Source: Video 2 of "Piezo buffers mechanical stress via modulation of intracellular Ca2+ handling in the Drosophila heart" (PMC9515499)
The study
The authors ask whether Piezo takes part in the heart's response to mechanical force. They compare hearts of control flies (w1118) and Piezo knockout flies (PiezoKO, an amorphic allele), using osmotic swelling, changes in air pressure, and calcium imaging.

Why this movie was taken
It belongs to the hypotonic stress test, in which diluted saline (172 mOsm, against 311 mOsm for isotonic) makes cells swell and stretches their membranes. By file order and text, this is the PiezoKO heart; Movie S1 is the control. The file has no descriptive caption, so this match is likely but not certain. Heart movies were made from semi-intact 3-day-old adults, with a x40 water-dipping objective at 200 frames per second; hypotonic solution was applied 5 min before analysis. Single greyscale panel; no fluorescent marker is described for these movies. The heart region, any solution change within the clip, and the frame interval of this file are not stated. Scale bar 50 µm.

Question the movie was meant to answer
How does the wall of a heart lacking Piezo move under hypotonic stress?

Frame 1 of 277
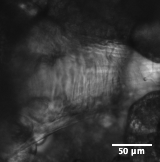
This is the adult fly heart, a muscular tube whose wall is a single layer of cardiomyocytes wrapped around a hemolymph-filled lumen. Their myofibrils run mostly around the tube, probably producing the closely spaced crosswise striations here, so shortening narrows the lumen and relaxation lets it refill. The wavy fibres along one flank may be longitudinal muscle beneath the heart, and the oblique strand on the other side is probably an alary or suspensory fibre, which would tether the tube and help pull it open. The large rounded bodies beside it, one granular, are probably pericardial nephrocytes or fat body.

In fly hearts the beat is myogenic: calcium entry and release from the sarcoplasmic reticulum drive each contraction, and calcium reuptake allows relaxation. Piezo, a stretch-gated cation channel, could couple membrane tension to that calcium handling. Diluted saline draws water into the cells and stretches their membranes; this heart, probably PiezoKO, tests how the wall copes without that sensor.

The striated region is intact and about 55–60 µm across, with no obvious rupture. One frame cannot show whether it is contracted or relaxed, nor, without an isotonic view, whether its cells are swollen.

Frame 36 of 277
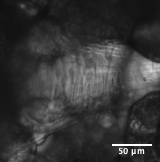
The heart wall does not beat in this interval: the cardiomyocytes keep their striation spacing, the flanks keep their separation, and the oblique strand beside the tube is not tugged. The only movement is a slow sway. The middle striations and wavy fibres slide by a little under a micron toward the bright narrow end around frame 28 and then ease back, while the granular body beside the tube does not slide with them. That is probably a gentle pull by longitudinal or neighbouring muscle, not a cardiac cycle.

Semi-intact hearts of young flies usually beat 1–3 times per second, contracting for 0.2–0.28 s each time [PMC5459509]. The presumed control heart beats about every 11 frames throughout its file, which at 200 frames per second would be an implausible 18 per second, so frames were probably skipped in these files. At the control's pace, this heart has already missed about three beats. A pause with low calcium or a sustained contraction would look the same, and neither can yet be blamed on hypotonic stretch or on loss of Piezo. The wall does not swell measurably, which fits cells already several minutes into the diluted saline.

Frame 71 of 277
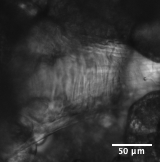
The heart wall still does not beat. The cardiomyocytes keep their length, both flanks hold the same separation, and the tethering strand is unpulled. The slow sway continues: the middle striations and wavy fibres slide away from the bright narrow end until about frame 40, then return past their start, by about a micron in all, while the granular body stays put along that axis. The movement takes many frames each way and involves only part of the tissue, so it is not random jitter. It is probably a slow pull by longitudinal or neighbouring muscle, and too slow and small for a heartbeat.

At the presumed control's pace of about 11 frames per beat, the quiet period now spans some six missed beats, too long for an ordinary diastole. The pacemaker may have paused, or its excitation may be failing to reach these cells. The stable width gives no sign of progressive swelling or relaxation, but cannot tell a relaxed wall from one held in steady contraction, or show what Piezo loss contributes.

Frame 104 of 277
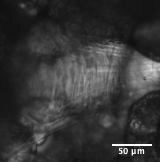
The heart wall remains without a beat: the cardiomyocytes keep their striation spacing, and neither flank nor the oblique strand is pulled. The slow sway goes on, carrying the middle striations and wavy fibres toward the bright narrow end by nearly a micron between about frames 81 and 102. Because it keeps recurring in the wall and its longitudinal fibres but not in the granular body, a weak, slow pull from longitudinal or neighbouring muscle fits better than passive jitter. Ventral longitudinal fibres are thought to be modified skeletal muscle [PMC10744189], so they could move while the cardiomyocytes rest.

The quiet now equals about nine beats of the presumed control heart, so this is a genuine pause. Probably the pacemaker is not firing, or its excitation is not reaching these cells or triggering enough calcium release to shorten them. A steady contraction also remains possible, since no relaxed or contracted width is available for comparison. Whether hypotonic stretch or missing Piezo is responsible cannot be judged from one heart.

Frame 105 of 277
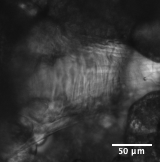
The heart wall does not contract in this single step. The heart, the oblique strand and the granular body all jump together by about 0.3–0.5 micron in the same direction, undoing a similar jump one frame earlier. A movement shared by tissues inside and outside the tube, reversed within one frame, is a jolt of the whole preparation or the microscope, not muscle shortening.

Once this shared shift is set aside, the striations keep their spacing, the flanks keep their separation and the dim end of the tube looks unchanged. The pause therefore continues, and this step says nothing new about calcium, the pacemaker or Piezo.

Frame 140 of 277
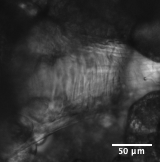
The heart wall stays without a beat. The flanks do not draw together, the oblique strand is not pulled clearly, and the dim end of the tube is unchanged. The slow sway carries the middle striations and wavy fibres about a micron away from the bright narrow end until about frame 115, and back again by the end of the interval. The heart is therefore not mechanically frozen, but nothing in it resembles a cardiac contraction.

The quiet now equals some 12 beats of the presumed control heart, so failure to start or conduct a beat is much more likely than an ordinary diastole. A held contraction cannot be excluded. If this is PiezoKO, one guess concerns calcium stores: Piezo has been reported in the sarcoplasmic reticulum of fly cardiomyocytes, so its loss could weaken stretch-dependent calcium release there. The stillness alone does not show this.

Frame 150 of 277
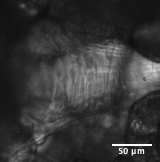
The heart wall starts to move again. Through most of this interval the cardiomyocytes stay still. From about frame 148 the dim stretch of tube farthest from the bright narrow end changes abruptly. Fine crosswise striations appear there where the wall had looked smooth, and the neighbouring rounded tissue loses its sharp dark border along that flank. The middle striations slide by less than a micron toward the bright narrow end, and the granular body outside the tube moves the same way. The flanks do not draw together; the edges of the dim end shift slightly outward.

The wall there has moved through the focal plane, as would happen if local cardiomyocytes had begun to shorten and lift it. Calcium may be rising first in those cells, or a wave may be arriving from beyond the field. A contraction outside the field could instead tug the wall or push fluid into this segment.

The quiet lasted about 147 frames, or 13 beats of the presumed control heart, so this ends a true pause and not merely a long diastole.

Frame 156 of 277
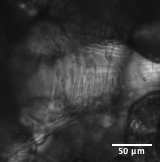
The heart wall relaxes, or is released, from its first twitch. Over about six frames the fine striations at the tube's dim end fade and the adjoining rounded tissue regains its dark border. By the end that border is at least as sharp as before the twitch, so the wall has come fully back to its earlier position and slightly past it. The middle striations ease back by less than a micron, and the flanks never draw together.

This is one complete twitch, with a fast rise and a slower fall, but a very small one. It stays displaced for about six frames, somewhat longer than the four or so that contraction lasts in the presumed control heart, so its timing suits an ordinary heartbeat even though its size does not. The cardiomyocytes may be weakly activated here, or a stronger contraction beyond the field may be tugging the wall. Passing the earlier rest position suggests that the quiet wall had been held slightly short of full relaxation, or that it was refilled as the twitch ended. Hypotonic stretch or missing Piezo could make activation weak, but a single event cannot show it.

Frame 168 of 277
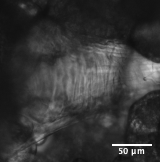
The same stretch of heart wall is activated or tugged again. At first it goes on relaxing for a few frames past its earlier rest position and stays there. Within the last two frames fine crosswise striations return at the dim end of the tube and the adjoining rounded tissue loses its dark border, just as in the first episode. The middle striations slide by under a micron toward the bright narrow end, the tethering strand is barely pulled and the flanks do not draw together.

A repeat in the same place and form makes random jitter unlikely. Either these cardiomyocytes are being weakly excited again, or a contracting region outside the field keeps pulling on them. The two onsets are about 18 frames apart, some one and a half beats of the presumed control heart. That suits a heart restarting slowly after its pause, and not rapid, fibrillation-like twitching. Neither reading isolates an effect of Piezo loss.

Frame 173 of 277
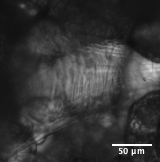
The dim stretch of heart wall relaxes, or is released, from its second twitch. The fine crosswise striations fade first, then the dark border of the adjoining rounded tissue returns and sharpens, step by step across the interval. The middle striations shift back slightly and the flanks do not clearly change separation, so the twitch again ends without a full beat visible here.

This movement came on within about two frames but takes about five to reverse. Fast onset and slower recovery suit a muscle twitch, in which calcium release is abrupt and reuptake by the sarcoplasmic reticulum more gradual. They cannot say whether the contracting cells lie here or just outside the field.

The wall stays displaced for about five frames, slightly less than in the first twitch and close to the four-frame contraction of the presumed control heart. Its duration is therefore that of an ordinary beat, and only its size is unusually small. Two similar episodes suggest recurring beats, but not what Piezo contributes.

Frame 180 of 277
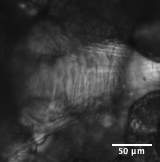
The same stretch of heart wall starts a third twitch, or is pulled a third time. The cardiomyocytes stay relaxed or released for most of the interval; then, within the last two frames, the tube's dim end regains faint crosswise striations and the neighbouring rounded tissue loses much of its dark border. The nearest middle striations shift lengthwise by just under a micron toward the bright narrow end, and the granular body outside the tube shifts by as much, while the flanks do not draw together.

The abrupt onset fits a sudden rise in calcium, here or in adjoining muscle. A lengthwise shift shared with tissue beside the tube mildly favours a pull along the preparation over circular shortening of these cells alone, although the presumed control's contraction also begins with a slide toward its narrow end.

The onsets are about 18 and then 13 frames apart, so the interval is shortening toward the roughly 11 frames per beat of the presumed control. The pacemaker may be speeding up as it recovers from the pause, though two intervals cannot yet establish that. Neither the pause nor this restart identifies Piezo loss.

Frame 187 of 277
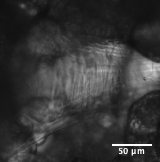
The heart wall relaxes, or is released, from its third twitch. The dim end of the tube stays displaced for about three frames with its fine crosswise striations still visible. Those striations then fade while the adjoining rounded tissue regains its dark border, which is still sharpening at the end. The nearest middle striations ease back by about a micron, away from the bright narrow end, reversing the earlier lengthwise shift. The flanks still do not clearly draw together.

This matches the second episode: abrupt onset, then slower recovery over several frames. Such repeatability favours one recurring contraction, with calcium probably released quickly and taken back up more slowly, over irregular independent twitches. The wall springs back toward its former position, so its elastic recoil and relaxation appear to work at least here.

The elastic return of the middle striations also fits passive tissue pulled by a contraction just outside the field. What Piezo loss adds cannot be judged without the control.

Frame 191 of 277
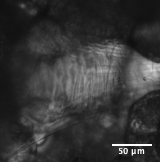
The heart wall's fourth twitch, or tug, begins after a rest of only about three frames. The cardiomyocytes hold their relaxed position at first. Fine crosswise striations then faintly return at the dim end of the tube, becoming clearer in the last frame as the adjoining rounded tissue loses the sharpness of its dark border. The middle striations and oblique strand move by about half a micron, and the flanks do not draw together.

The rhythm is accelerating smoothly: onsets are about 18, 13 and then 10–11 frames apart. Mainly the rest between twitches is shortening, so the pacemaker may be reaching threshold sooner with each beat, or the sarcoplasmic reticulum reloading and releasing calcium faster. The latest interval matches the 10–12 frames of the presumed control heart, so the restarted rhythm has reached an ordinary rate. A warming-up of this kind after a pause suggests a recovering pacemaker more than disorganised, fibrillation-like activity. It cannot by itself be assigned to swelling or Piezo loss.

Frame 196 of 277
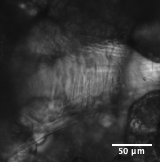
The heart wall relaxes, or is released, from its fourth twitch, so the quicker pace has not yet fused the twitches into a sustained contraction. The dim end of the tube stays displaced for about two or three frames with its fine crosswise striations visible; these then fade over the next few frames as the adjoining rounded tissue regains its dark border. The middle striations ease back by at most about a micron, away from the bright narrow end, and the flanks do not clearly change separation.

The episode lasts about as long as the second and third, so mainly the rest between them has shortened. If these cells are contracting, their calcium reuptake probably still keeps up, while the trigger comes sooner. If they are only being pulled, the same holds for the muscle outside the field, and this wall merely recoils. The near-complete return suggests that relaxation is not the failing step here, whatever Piezo contributes.

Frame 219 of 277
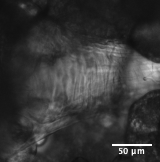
The heart wall makes, or is pulled into, three more twitches in this interval, so the restarted rhythm runs on without a break. Each time, fine striations appear at the tube's dim end and the border of the adjoining rounded tissue softens, peaking near frames 201, 210 and 219, with full recovery between them. The middle striations slide by just under a micron toward the bright narrow end at each twitch. The flanks do not draw together; the edges of the dim end move outward by a micron or two.

The onsets are now about 10, 9 and 9 frames apart, so the acceleration continues but is flattening, as expected if a pacemaker is settling at a steady rate after the pause. That rate is already slightly faster than the presumed control's 11 frames per beat. The twitches are also becoming shorter, just under four frames against about six for the first, which probably reflects faster calcium reuptake or shorter excitation at a higher rate.

At the seventh twitch, the oblique strand and the rounded tissue move about a micron farther outward than before. Longitudinal, alary or body-wall muscle may be adding a slow pull of its own. None of this can be assigned to Piezo loss from one heart.

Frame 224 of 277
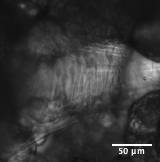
The heart wall relaxes, or is released, from its seventh twitch along the same course as the earlier ones. The dim end of the tube stays displaced for about three frames, with its fine crosswise striations still visible. Those striations then fade as the adjoining rounded tissue regains its dark border, which sharpens up to the end. The middle striations ease back by about a micron, away from the bright narrow end, while the flanks do not clearly change separation.

Recovery keeps pace with the quickening rhythm, so calcium reuptake in the contracting muscle, or elastic recoil of a wall that is merely pulled, is not limiting at this rate. The oblique strand and the rounded tissue come only part of the way back, however, and remain up to about a micron outward of their previous rest. A slower pull, probably from longitudinal, alary or body-wall muscle, therefore still lies under the beat. The recoil would look the same if the contracting cells lay just outside the field, and it does not show what Piezo loss changes.

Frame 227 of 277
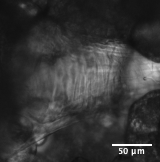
The heart wall begins its eighth twitch, or is pulled into it, on time and almost as soon as it has recovered from the seventh. The dim end of the tube stays near rest for one frame. Faint crosswise striations then return there, and the dark border of the adjoining rounded tissue softens over the next two frames. The middle striations shift by about a micron toward the bright narrow end, and the flanks do not draw together.

This onset follows the last by about 8 frames, continuing the gentle shortening of intervals, so no early or extra beat is needed to explain it. The trigger is regular, probably a pacemaker near its settled rate. The contracting muscle, here or just outside the field, is excitable again within a few frames of relaxing, so any refractory period is shorter than the interval. The oblique strand and rounded tissue remain shifted outward throughout, showing that their slow displacement is separate from the beat. A steady rhythm of small movements still cannot be assigned to swelling or Piezo loss.

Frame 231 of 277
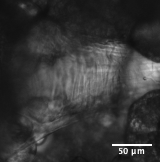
The heart wall relaxes, or is released, from its eighth twitch, so the quick rhythm does not fuse into a held contraction. The dim end of the tube stays displaced for about two more frames, with faint crosswise striations and little of the neighbouring tissue's dark border. That border then returns over the last two frames and is clearest at the end, as the middle striations ease back by about a micron away from the bright narrow end. The flanks do not clearly draw together.

The twitch runs the same course as its neighbours, lasting about four frames and reaching a similar displacement, though focus-dependent contrast is a poor measure of force. The contracting muscle, here or just outside the field, therefore probably clears and reloads its calcium fully within each cycle of about eight frames. The oblique strand and rounded tissue also come back to their earlier rest position by the end, so the slow outward pull that spanned these two twitches is letting go. This does not separate swelling from Piezo loss.

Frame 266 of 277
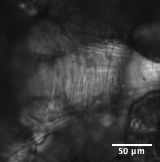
The heart wall keeps twitching, or being pulled, at a steady pace throughout this interval. Four more twitches peak near frames 235, 244, 252 and 260, each with fine striations appearing at the tube's dim end, the rounded tissue's border softening, and a slide of the middle striations of under a micron toward the bright narrow end. A fifth is just starting as the interval ends. The flanks never draw together, and the wall recovers fully between twitches.

The onsets are now a near-constant 8 frames apart, so the acceleration after the pause has levelled off. That is a regular rhythm, some 35–40% faster than the presumed control heart's 11 frames per beat, if both files keep the same rate. Each twitch lasts about four frames, as the control's contractions do. A single pacemaker that paused, restarted slowly and warmed up to a stable rate explains this better than conduction block or fibrillation.

The twitches are slightly smaller than the early ones, perhaps because less calcium reloads in the shorter rest, though slow drift of focus could do the same. What differs most from the control is the size of the movement, not its timing. One heart of each kind cannot show that Piezo loss is the reason.

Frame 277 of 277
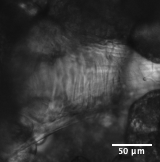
The heart wall makes, or is pulled into, its thirteenth and fourteenth twitches as the movie ends. The dim end of the tube gains fine crosswise striations and the adjoining rounded tissue's dark border softens, peaking near frames 268 and 276 with a full recovery between. The last twitch is just beginning to relax in the final frame. The middle striations slide by about half a micron, and the flanks do not draw together.

The rhythm remains regular at 8 frames per beat. Over the movie this heart thus shows one long pause and then an orderly restart whose intervals shorten smoothly to a plateau, which points to pacemaking as the step that failed and recovered. The muscle, here or just outside the field, responds to every cycle and relaxes each time, so excitability and calcium reuptake appear adequate at this rate. Yet no full narrowing of this region is ever seen, whereas the presumed control's wall moves strongly with every beat. Weak local contraction under stretch is one explanation; a contraction centred outside the field is another. More hearts would be needed to link the pause or the weak movement to Piezo loss.

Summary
The fly heart is a tube of cardiomyocytes whose mostly circular myofibrils narrow the lumen when calcium rises; calcium reuptake and elastic recoil let it reopen. Here the wall first makes no beat for about 147 frames; only a slow sway of about a micron passes through the striated wall and its longitudinal fibres. It then makes, or is pulled into, 14 small twitches, peaking near frames 150, 168, 181, 191, 201, 210, 219, 227, 235, 244, 252, 260, 268 and 276. The intervals shorten smoothly from 18 to 13, 11, 10 and 9 frames and settle at 8. At each twitch, fine striations emerge at the tube's dim end, the dark border of the adjoining rounded tissue softens, and the middle striations slide lengthwise by about half to one micron. Onset takes about two frames and recovery about five; the first twitch lasts about six frames, the later ones about four. No full narrowing is seen; the edges of the dim end shift outward by a micron or two. The presumed control heart (Movie S1) beats every 11 frames, which at 200 frames per second would be 18 beats per second, against the 1–3 usual for young semi-intact hearts [PMC5459509]. Frames were therefore probably skipped, and the pause probably lasted several seconds.

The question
The movie answers the question partly. If this is the PiezoKO heart after 5 min in hypotonic saline, its wall pauses for the equivalent of about 13 control beats, then restarts and accelerates to a regular rhythm some 35–40% faster than the control's, if both files keep the same rate. The pause is shown by frames 1–147 and the restart by frames 148–277 (for example, the softened tissue border at 219 against 140). The twitches last about as long as control contractions, but the image changes several times less at each beat, and the flanks never draw together. Some or all of the motion may come from muscle outside the field. One heart of each kind, without isotonic views, cannot show whether the pause or the weak movement results from swelling, Piezo loss or dissection.

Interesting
First, the heart does not stutter: it pauses once and then warms up to a steady rate while each twitch shortens. This could mean that the pacemaker stopped and recovered while excitation and calcium reuptake kept working. I am confident of the pattern, but only moderately of its cause. Voltage or calcium imaging along the whole tube, with a known frame rate, would test it.

Second, the wall slides lengthwise without narrowing, tissue beside the tube slides with it, and the edges of the dim end move outward. A neighbouring segment may be pulling this wall or pushing fluid into it; weak local contraction seen mainly through focus change is the alternative. The control's contraction also begins with a slide toward its narrow end, so the slide alone does not decide. My confidence is low to moderate. Wider-field imaging with labelled myofibrils, or cutting the longitudinal fibres, would distinguish them.

Third, a slow sway continues while the heart is paused, and around frames 217–231 the oblique strand and rounded tissue shift outward by about a micron across two twitches before returning. Longitudinal, alary or body-wall muscle may be contracting on its own, slower schedule. I am fairly sure of the movement, but not of its source. Calcium imaging in those muscles alone would test it.

